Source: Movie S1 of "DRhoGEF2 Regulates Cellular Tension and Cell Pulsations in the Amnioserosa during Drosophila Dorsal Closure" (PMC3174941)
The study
The authors film living Drosophila embryos during dorsal closure, the stage at which the lateral epidermis comes to cover the dorsal side. Until then the dorsal region is covered by the amnioserosa, a single layer of polygonal cells. They compare control embryos with embryos that have reduced or raised levels of DRhoGEF2, an upstream regulator of Rho signalling, and ask what this protein does in amnioserosa cells.

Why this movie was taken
It is the wild-type reference for the other genotypes. The embryo carries UbiCadh-GFP (E-cadherin tagged with GFP, shown in white, marking cell outlines) and the amnioserosa driver c381Gal4, with no DRhoGEF2 overexpression. It is at an early stage of dorsal closure. Single panel, time-lapse confocal microscopy, 30 s per frame, 37 min in total; a clock in minutes is printed at top left. There is no scale bar.

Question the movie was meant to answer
How do the outlines and apical areas of individual amnioserosa cells behave over time in a control embryo?

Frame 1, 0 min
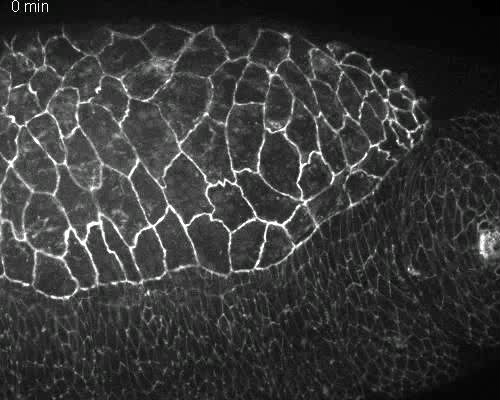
The amnioserosa is a temporary one-cell-thick epithelium that spans the dorsal gap and helps pull the two epidermal flanks together. E-cadherin-GFP marks the adherens junctions that link its cells and anchor their cortical actomyosin. In other studies of dorsal closure, actomyosin networks assemble and disperse beneath the apical surface every few minutes, so cells contract and relax, often out of phase with neighbours, before net constriction dominates. Rho signalling drives myosin activity, and DRhoGEF2 is an upstream activator; this control sets the normal behaviour against which altered DRhoGEF2 levels can be judged.

The tissue is still at an early stage: large amnioserosa cells fill a broad territory that tapers to a corner (canthus), where the cells are much smaller. The intensely E-cadherin-rich spot in the epidermis beyond this corner matches the posterior spiracle of other wild-type embryos, so this is the posterior canthus. The amnioserosa borders a tightly packed epidermis of small, narrow cells, many elongated dorsoventrally near the margin. Apical areas vary widely among neighbours. Some junctions are straight, suggesting tension, while others zigzag, as between two central cells, probably because the junction is longer than the distance it spans, as expected when adjoining apices have contracted or tension is low. The scalloped tissue border suggests uneven pulling along it. One frame cannot tell whether a small cell is constricting, mid-pulse or simply small.

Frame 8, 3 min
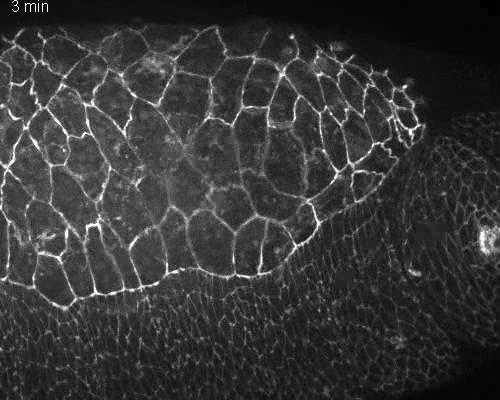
Amnioserosa cells are already pulsing: within minutes they open and contract their apices, while the epidermal margin holds nearly the same place and neighbours stay together. A small central cell just dorsal of the marginal row starts with a crumpled outline, widens by about a third within 1.5 min as its folds flatten, then loses about a third of that peak area by the end of the interval and crumples again. That is nearly one full cycle. The larger cell on its anterior side widens and shrinks almost in step with it, so these two are not yet trading area. The marginal cell directly beneath swells as the small cell shrinks.

Elsewhere an elongated cell's blunt, loosely outlined tip narrows to a sharp point within about 2 min, and a rounded marginal cell becomes V-shaped toward the epidermis, suggesting that pull has concentrated at one point. This mix fits asynchronous actomyosin pulses, with each cell contracting or being stretched by its neighbours, but myosin is not labelled. Wavy junctions probably record junction length shrinking more slowly than the apex does.

The central junctions fade abruptly in the last half minute, probably by leaving the focal plane, so this is not evidence of E-cadherin loss.

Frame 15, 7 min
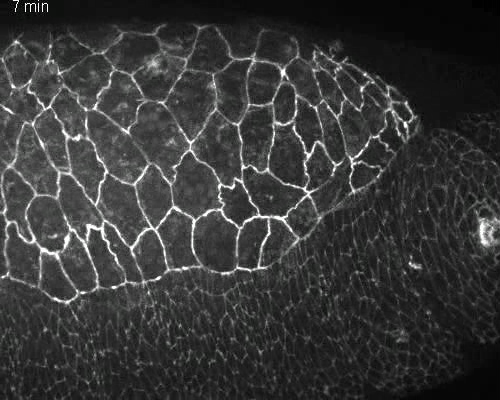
Amnioserosa cells now complete their first clear cycles. The small central cell, crumpled at about 3.5 min, widens until about 5.5 min, then collapses to roughly half that area by 7 min, and the border it shares with its larger anterior neighbour folds into a tight zigzag. The larger cell also opens from a crumpled outline at 4 min, peaks at about 6 min and stays broad at 7 min. Because the two widen almost together, the larger one is not simply being stretched by the smaller one's contraction. The marginal cell directly beneath fits that role better: it is smallest at 5 min, when the small cell is broad, and swells as the small cell collapses, probably pulled through their shared E-cadherin junctions.

That a crumpled border can smooth as its cell expands supports junctional membrane being stored as slack rather than removed at once. Toward the posterior canthus, another small cell also narrows into an oval, and the cells there are together slightly smaller than at the start.

The cells stay connected, and the small shift of the margin is shared by the posterior epidermis, so there is no clear net closure. The faded central junctions returned abruptly after 4 min, confirming a focal change rather than E-cadherin loss.

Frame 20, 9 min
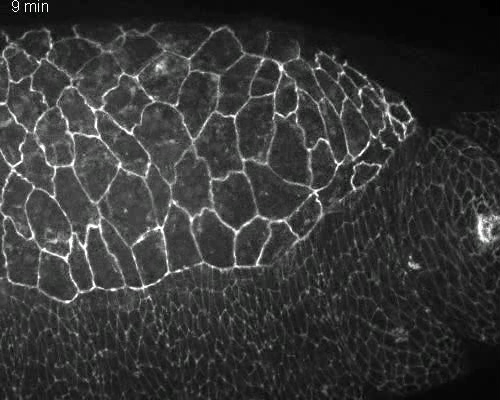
Amnioserosa cells are reversing their area changes, and the small central cell repeats its cycle. After its collapse at 7 min it widens steadily over the next 2 min, and its folded border mostly opens into a smoother outline, while the marginal cell beneath it shrinks again. The larger anterior neighbour narrows until about 8.5 min and then starts to widen. It thus trails the small cell by about 1.5 min, after pulsing almost in step with it earlier, which suggests that each cell runs its own rhythm rather than one driving the other. As myosin is unlabelled, passive stretching cannot be separated from active relaxation.

Farther from the canthus, a hexagonal cell collapses into a thin wedge as the cell on its far side broadens. An elongated cell dorsal to this pair also loses area, while another neighbour widens and its kinked border straightens. Phases thus differ even between adjoining cells. Cells keep their contacts, and junctional slack appears reusable, so here the pulses mainly redistribute area. Nearer the posterior canthus the cells also lose area from one pulse to the next, together about an eighth since the start, a first hint of net constriction.

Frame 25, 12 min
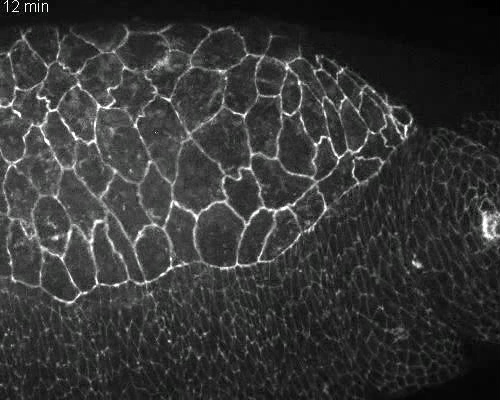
Amnioserosa cells are settling into repeated pulses. The small central cell, which contracted near 3.5 and 7 min and reopened by 9 min, contracts again within about 1.5 min. Its far-side and dorsal borders buckle into sharp folds, while the larger anterior neighbour swells from a narrow, kinked shape to a broad one and the marginal cell beneath swells too. By 12 min one folded border has largely smoothed though the cell remains small. Its minima lie roughly 4 min apart, a rhythm within the 1.5–6 min range of amnioserosa pulses measured elsewhere [PMC4656187].

The thin wedge seen at 9 min reopens into a hexagon as the broad cell beside it shrinks. Farther dorsally, an elongated cell rounds out as its neighbour narrows. Probably each contraction pulls on relaxed neighbours through shared E-cadherin junctions, so area passes back and forth.

The epidermal margin has barely moved, but the posterior canthus now sits about a third of a cell width inward of its starting place, and the cells near it have together lost about a sixth of their area. The pulses redistribute area in the central cells while the posterior end may be starting to constrict.

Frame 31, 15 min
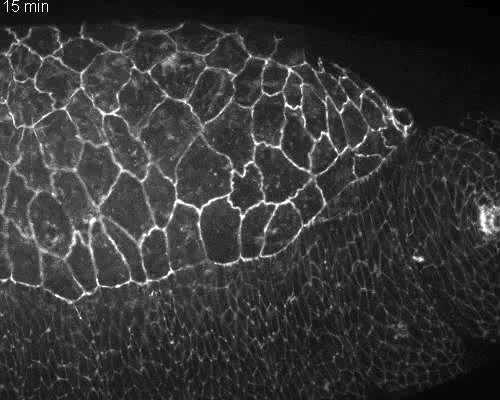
Amnioserosa cells keep cycling, and the small central cell now completes another contraction, the best evidence so far for a sustained rhythm. It reopens between 12 and about 13.5 min as its folded border flattens into a step, then contracts within about 1.5 min. By 15 min it is tightly crumpled, with folds around most of its outline. Its minima near 3.5, 7, 11 to 12 and 15 min keep the spacing close to 4 min. The larger neighbour away from the canthus, once almost in step, is now nearly opposite: it narrows and its base kinks, then it swells and straightens. The two cells have drifted apart in phase, as expected if each has its own pulse period.

Farther dorsally, a large hexagonal cell contracts into a narrow oval while an adjoining elongated cell broadens, and their shared vertex shifts toward the canthus. Probably actomyosin contraction in one cell stretches its relaxing neighbour, though either could lead. Slack again forms and is taken up as contacts persist.

The posterior canthus and margin hold nearly still over these 3 min, but the cells near the canthus have together lost about a quarter of their starting area, so net constriction there is proceeding beneath the local exchange.

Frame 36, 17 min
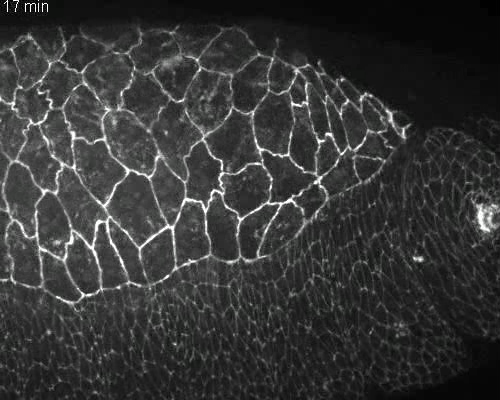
The amnioserosa's main pair of cells has swapped phase again. The small central cell, tightly crumpled at 15 min, stays folded for about half a minute, then opens within about 1.5 min into a broad, rounded outline. The larger neighbour away from the canthus loses about 40% of its area over nearly the same time, and so, more mildly, does the marginal cell beneath the pair. The border shared by the pair becomes a fine zigzag while the central cell's other borders smooth out, so slack now gathers beside the shrinking cell. This fits active contraction in the neighbours, probably stretching a relaxing central cell, though the changes overlap too closely to show which leads.

Farther dorsally, the narrow oval seen at 15 min re-expands into a round cell, making its contraction reversible too. Nearby, an elongated cell broadens as the large cell beside it shrinks and kinks. At the margin, a small, arched cell opens and its dorsal border straightens; marginal cells have been pulsing alongside the others throughout.

The canthus and margin shift little in this interval, yet the posterior cells continue to shrink from pulse to pulse, so net loss of area is confined to that end.

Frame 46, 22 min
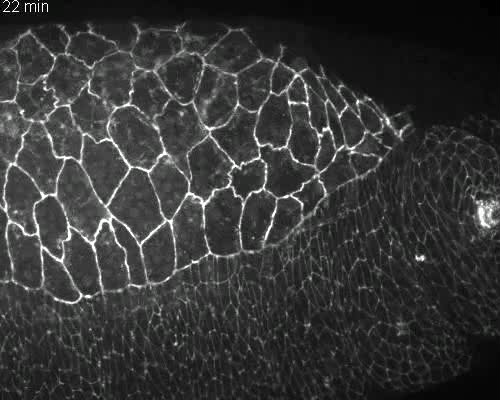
The amnioserosa's pulsing remains sustained rather than damping out. The small central cell, broad at 17 min, crumples by about 18 to 19 min, reopens by 21 min and is tightly folded again at 22 min, so its roughly 4 min rhythm has now held for six contractions. Its larger neighbour away from the canthus still cycles in near opposition, broadening, narrowing to a kinked wedge, then widening again.

Farther from the canthus, a large oval cell contracts more slowly, over about 2 min, while the cell beside it swells from an irregular shape to a round one and a thin wedge below opens into a pentagon. By 22 min the oval cell has re-expanded and the round one has shrunk, whereas the pentagon is only just past its widest. One contracting cell may therefore stretch several neighbours at once, probably through shared E-cadherin junctions, although myosin is unseen.

The margin beneath the central pair shifts slightly dorsally, more than the nearby epidermis, while the margin farther from the canthus holds. Together with posterior cells that have now lost about a third of their starting area, this suggests an early advance at the posterior end, not yet tissue-wide closure.

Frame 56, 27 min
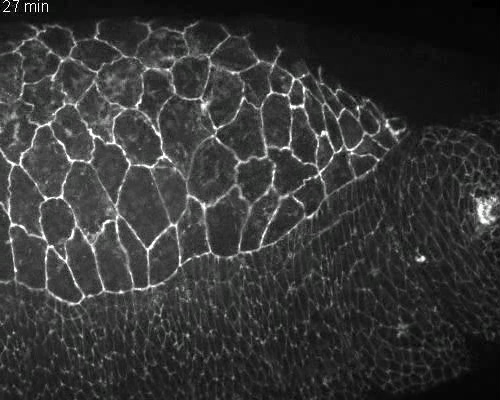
The central amnioserosa keeps exchanging area. The small central cell opens from its crumpled state at 22 to 23 min to a broad, rounded shape over about 2 min, holds it to about 25.5 min, then contracts into folds over about 1.5 min. This contraction follows the last by about 4 min and is only a little faster than the opening, so abrupt contraction and slow restretching cannot be told apart by speed at this frame rate. The cell is already reopening by the end of the interval.

The larger neighbour away from the canthus broadens by 23 to 24 min, while the pentagonal cell on its far side is squeezed into a narrow oval. The neighbour then narrows as that cell reopens, so it probably exchanges area on two sides.

Farther dorsally, a strongly zigzag junction persists for over 4 min, then straightens within about a minute as an adjoining cell widens. Slack can therefore outlast a typical pulse and still be recovered.

The marginal shift noted at 22 min pauses but is not undone: the margin beneath the central pair stays dorsal of where it began. Posterior cells go on shrinking and have together lost about 40% of their starting area.

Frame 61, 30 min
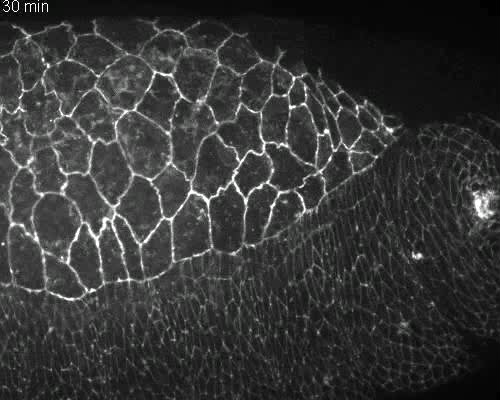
Amnioserosa cells in the centre and along the margin are exchanging area in the rhythm they have kept since the start, while the posterior tip draws in. The small central cell opens to a broad, rounded shape by about 29 min, then shrinks within a minute and kinks the border toward its larger neighbour. This contraction follows the last by about 3.5 min. The larger neighbour narrows and its ventral border buckles, overlapping the central cell's opening.

Farther from the canthus, a small oval cell near the margin swells steadily into a large round one as the elongated cell beside it loses much of its area. Two adjoining marginal cells narrow and their dorsal junctions fold tightly, whereas another marginal cell nearer the canthus widens. Probably contracting cells are stretching relaxed neighbours, though myosin remains unseen.

At the posterior canthus, the borders of the last small cell gather into a bright E-cadherin focus and the canthus retreats by about a fifth of a cell width. That cell may be leaving the sheet, as cells at the posterior canthus do in other embryos [PMC12402285], or turning out of view. The cells nearby now hold little more than half of their starting area, so constriction of the posterior end is established even though the margin farther forward has not advanced.

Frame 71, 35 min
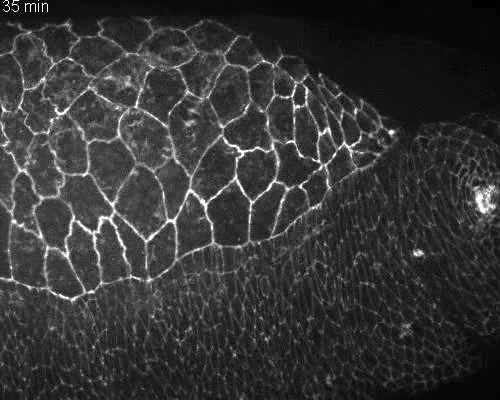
Amnioserosa cells keep pulsing. The large round cell near the margin, swollen at 30 min, shrinks to a small oval by about 32 min, rounds up again by 33 to 34 min and is narrowing at 35 min. Just dorsal of the marginal row, a large cell stretches, shortens and re-expands, also within about 5 min.

The small central cell passes through another full cycle: strongly kinked at about 31 min, wider by 32 min, contracted again at 33.5 min and broad at 35 min, when its shared border with the larger neighbour is nearly straight. The larger neighbour changes much less than before, as pulses damp when constriction takes over in other studies [PMC4656187]. The pair's dorsal border is tightly folded at 35 min, so slack probably appears wherever local pulling drops. The folds above the narrow marginal cells open near 32 min as one of these cells widens, then return as it narrows, so they follow its pulse.

Below the central pair the margin flattens and creeps dorsally again, slightly more than the nearby epidermis does, while the margin farther from the canthus holds. Since cells between the pair and the posterior canthus now have about half of their starting area, this probably is a local advance of closure from the posterior end.

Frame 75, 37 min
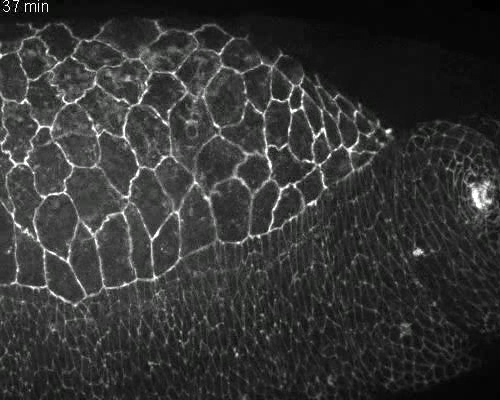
Amnioserosa cells are still pulsing as the recording ends. The small central cell contracts once more: it halves in area within about 1.5 min and is small and angular by 37 min. That is about 3.5 min after its previous contraction, so its rhythm has stayed regular to the end. The larger neighbour away from the canthus rounds out without gaining area, and the pair's folded dorsal border smooths, probably because the contracting cell pulls it taut.

The folds above the narrow marginal cells open again as one of these cells broadens and its sides straighten. The large oval cell dorsal to them narrows over the same period, so slack is recovered with each expansion.

Below the central pair the margin moves dorsally together with the posterior epidermis and ends about two-thirds of a cell width from where it began, whereas the margin farther from the canthus has not advanced. The posterior canthus has moved inward by about three-quarters of a cell width, and cells near it have lost about half of their area. Over 37 min, then, this control tissue combines asynchronous, reversible area exchange with lasting contacts and a slow net constriction at its posterior end. Some of that loss could be foreshortening on the curved surface.

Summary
The amnioserosa behaves as a mechanically coupled sheet of pulsing cells. Each cell repeatedly contracts and re-expands its apex, and shared E-cadherin junctions probably pass the pull to its neighbours. Pulsing is present from the first minutes, in central and marginal cells alike. One small central cell contracts near 3.5, 7, 11–12, 15, 19, 22–23, 27, 30–31, 33–34 and 37 min, a steady rhythm of just under 4 min that roughly halves its area each time. The marginal cell beneath it does the opposite for most of the movie. Its larger anterior neighbour starts almost in step, has a slightly longer period, and slips into opposition. Junctions fold as apices shrink and smooth as they widen, without visible loss of contact. Actomyosin pulses probably drive this, but neither myosin nor Rho activity was imaged.

Beneath the pulses there is slow net change at the posterior end, identified by the posterior spiracle. Eleven tracked cells between the central pair and the posterior canthus lose about half of their combined area, whereas ten farther anterior lose none. The canthus moves inward by about three-quarters of a cell width, and the posterior margin advances dorsally while the margin farther anterior holds.

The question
Control amnioserosa cells continually and reversibly change apical area and outline, asynchronously, over a few minutes, while staying connected. The movie answers this clearly. The 0–9 min frames show the first two cycles, and those at 15, 17, 22 and 27 min show them repeating: the central cell is crumpled at 15, broad at 17, and folded at 22 and 27.

It also shows that cells differ in how much area they keep: central and anterior cells mostly recover it, posterior cells do not. How much of the posterior loss is true apical constriction is less certain, because the surface curves away there and the posterior epidermis moves. The movie cannot test DRhoGEF2's role without the other genotypes.

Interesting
1. The posterior cells shrink steadily while still pulsing, and the last cell at the canthus gathers into a bright E-cadherin focus by about 33 min. This could be early posterior constriction with a cell leaving the sheet, as happens at the posterior canthus in other embryos, where early caspase activity is also posterior [PMC12402285]. The shrinkage is well supported; the cell's fate is not, since it could turn out of view. Three-dimensional tracking with membrane and caspase reporters would test this.

2. The small central cell and its larger neighbour drift from nearly in step to opposite within about 15 min, so "antiphase" between them is not fixed. This suggests that each cell has its own oscillator and that coupling is weak. The drift is clear in this pair, the interpretation is a guess. Imaging medial myosin in both cells, and removing one by laser, would test it.

3. Some folded junctions outlast a pulse yet later straighten, while others open and refold with each pulse, so junctions may store membrane as reusable slack. Elsewhere, excess junction is removed by endocytosis as the tissue contracts [PMC6291457], which may be how the posterior cells keep mostly straight borders while shrinking. The folding is clear, storage and removal are inferred. Measuring junction length alongside E-cadherin turnover would test it.

